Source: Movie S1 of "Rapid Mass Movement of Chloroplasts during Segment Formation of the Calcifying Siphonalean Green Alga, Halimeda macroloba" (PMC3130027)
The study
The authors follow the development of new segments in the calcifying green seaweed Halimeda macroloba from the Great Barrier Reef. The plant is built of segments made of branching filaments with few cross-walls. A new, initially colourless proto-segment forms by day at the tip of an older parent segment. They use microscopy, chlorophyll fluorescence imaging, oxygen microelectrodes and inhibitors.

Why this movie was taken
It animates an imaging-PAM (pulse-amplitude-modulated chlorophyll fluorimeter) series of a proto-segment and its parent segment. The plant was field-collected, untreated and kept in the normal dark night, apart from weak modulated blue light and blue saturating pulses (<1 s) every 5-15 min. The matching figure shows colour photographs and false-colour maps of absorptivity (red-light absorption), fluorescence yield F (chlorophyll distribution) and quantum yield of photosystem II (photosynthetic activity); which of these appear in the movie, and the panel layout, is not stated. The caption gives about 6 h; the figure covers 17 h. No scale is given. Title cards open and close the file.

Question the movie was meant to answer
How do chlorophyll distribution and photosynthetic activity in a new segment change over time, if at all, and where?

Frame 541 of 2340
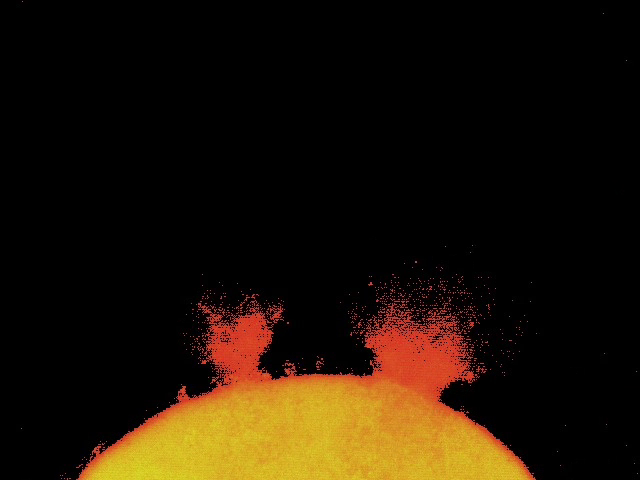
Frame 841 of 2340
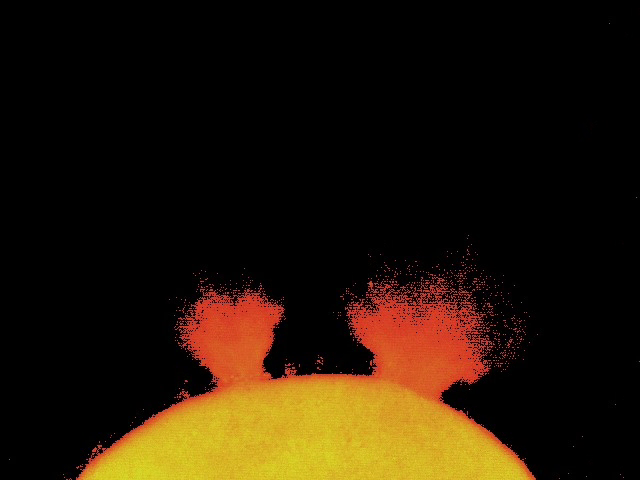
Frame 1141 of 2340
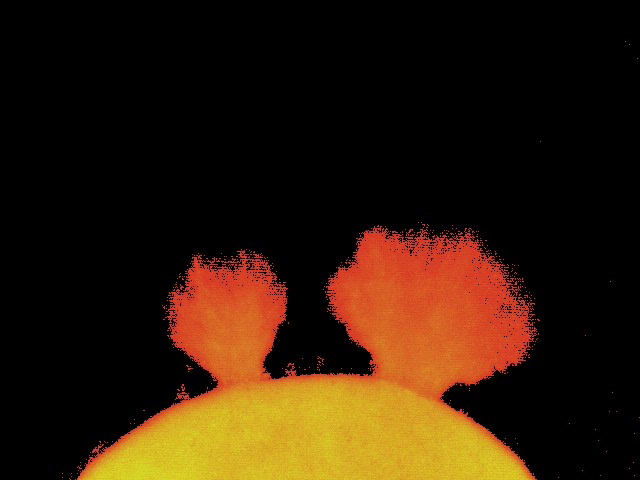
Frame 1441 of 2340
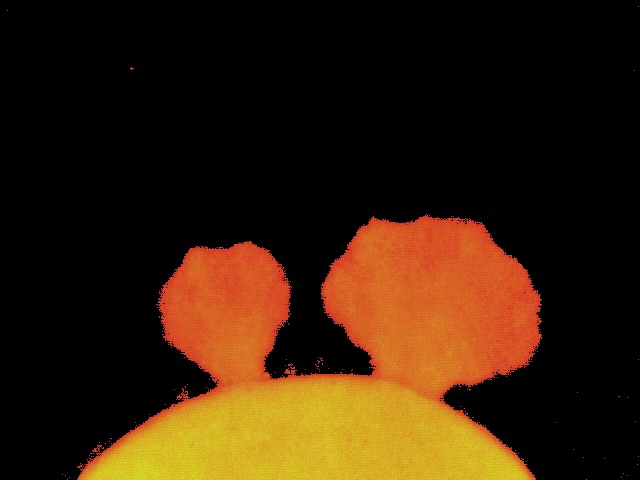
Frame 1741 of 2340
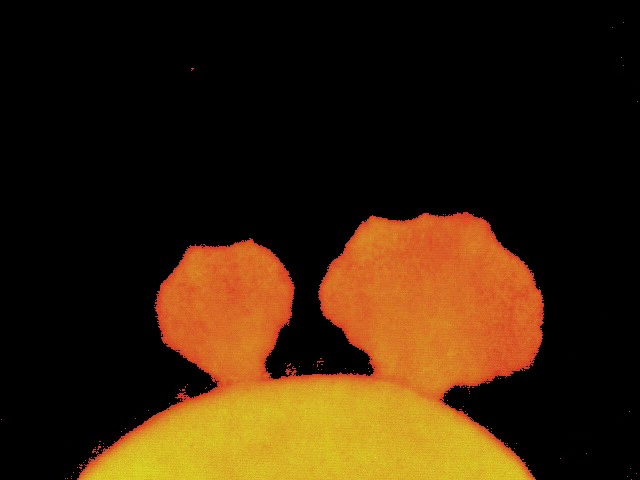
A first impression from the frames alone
Pale segments fill with chlorophyll signal at night from stalk to margin, inside a body that mostly already exists. The frames show a long lag with signal mainly in the stalks, then dense signal spreading through core, flanks and lobes in roughly two hours (about 30 frames per map, 5 min per map), ending in sharp lobed outlines that then barely move. In the larger outgrowth the earliest sparse pixels already reach close to the final distal and outer margins, so most of the spread looks like pigment filling standing colourless tissue, not elongation. The plant is in near-darkness and the rise is large, so bulk arrival of ready-made chloroplasts along siphons with few cross-walls is an attractive inference. Plastids maturing in place along an age gradient could give the same map.

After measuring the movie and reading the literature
White seaweed segments fill with chloroplasts at night
In one plant on one night, after about an hour of standstill, chlorophyll signal spread from stalk to rim of two new seaweed segments that already stood there as white tissue; the source paper reports and plots this as a mass movement of chloroplasts.

Halimeda builds a new segment in two steps: a colourless scaffold by day, greening at night. The first reader inferred that the signal fills a standing body rather than following its growth, and that ready-made chloroplasts arrive from the parent. The first is well supported in 2 of 2 segments; the second is supported by the paper's other experiments, not by this movie's pixels. Both are the source paper's own message. Everything measured here is one plant on one night.

The movie is a clean series of 61 fluorescence maps, nominally five hours. For roughly 70 minutes nothing advances: 21-28% of each final outline is lit, near the stalks. Then both segments fill, passing 90% by map 40. Within sectors the next ring outward never rose first, in 27 of 27 and 47 of 47 steps. This is not a dim even rise crossing a display floor: outer rings climb steeply when the innermost ring has nearly stopped. The front moves at about 0.4 um/s in the large segment and 0.26 in the small one, the latter falling to 0.18-0.19 at looser thresholds, and slows outward. Scale and interval are approximate. The paper gives 0.48 um/s for single plastids and 0.65 for the mass. Afterwards all rings brighten together, and the lit area still grows 9%.

The reader's cue for a pre-existing body, sparse early pixels near the margin, holds on the large segment's right flank but hardly at its top. The decisive evidence is Fig. 5: a white photograph and an absorptivity outline at 0 h, by eye about four fifths of the 5 h area.

Maturation in place is not excluded by the movie, and no blocked-node test exists. Confocal images of plastids entering filaments favour import. Two inhibitors together kept 20 of 20 segments white, but they also stopped filament growth, so this alone does not isolate import. The parent shows no clear matching loss. Division, maturation and new filaments, which the paper reports or proposes, suit the late general rise (inference).

Beyond the text there remain the standstill, the slowing, and a dip then brightening of parent tissue under the large node. The dip is absent under the small node, so I give it little weight.

Verdict: observation confirmed, interpretation supported, already the headline of the source paper. Interest is low.

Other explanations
1. Elongation drives the spread: ~3%. Against: white tissue and full Abs outline at 0 h. For: ~15-20% area gain over 5 h by eye, partly threshold.
2. Plastids maturing in place along an age gradient as main cause of the fast phase: ~10%. For: low early PSII yield, late rise in all rings, and a gradient in maturation would give the same ring order. Against: confocal shows tips mainly lacking plastids at first and plastids moving in. The movie cannot exclude it.
3. Display floor: under 2%. It shapes the edge, but a shared rise with offset is rejected in both segments.
4. Drift or global gain: under 2%. The parent outline stays put by eye; parent change is regional (11 of 50 patches dip, others rise).
5. New green filaments growing through the scaffold (the paper's phase 2): a likely contributor to the later rise; not separable here.

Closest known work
PMC3130027 (opened, the source): same plant, movie and conclusion. Left over here are only the per-map kinetics of one dataset (lag, slowing, two speeds), a refinement. It cites Drew and coworkers on nightly chloroplast withdrawal in mature Halimeda segments, and Borowitzka and Larkum on proplastids; those papers were not opened. PMC4408836 (opened by keyword, siphonous algae review): no mention of Halimeda or chloroplast. PMC12086157 (Chara, abstract only, a check, not opened): chloroplasts resettle a bleached window over weeks; different alga, and not new-segment filling. Searches in checks found no other account of Halimeda segment greening.

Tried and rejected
Early sparse pixels as proof of a full-size body: only the right flank, not the distal top. Even rise plus display floor: rejected in 2 of 2 segments. Duplicated or spliced maps: none. Parent loss balancing import: not demonstrable. Parent dip as a general feature of nodes: fails, 1 of 2 nodes. Low-threshold speed fits in the left segment: poorer and slower, reported but not relied on. The left inner rings stall at about maps 26-40 and the right ones do not: unexplained, 1 of 2. A check returned nothing and was replaced by a check.

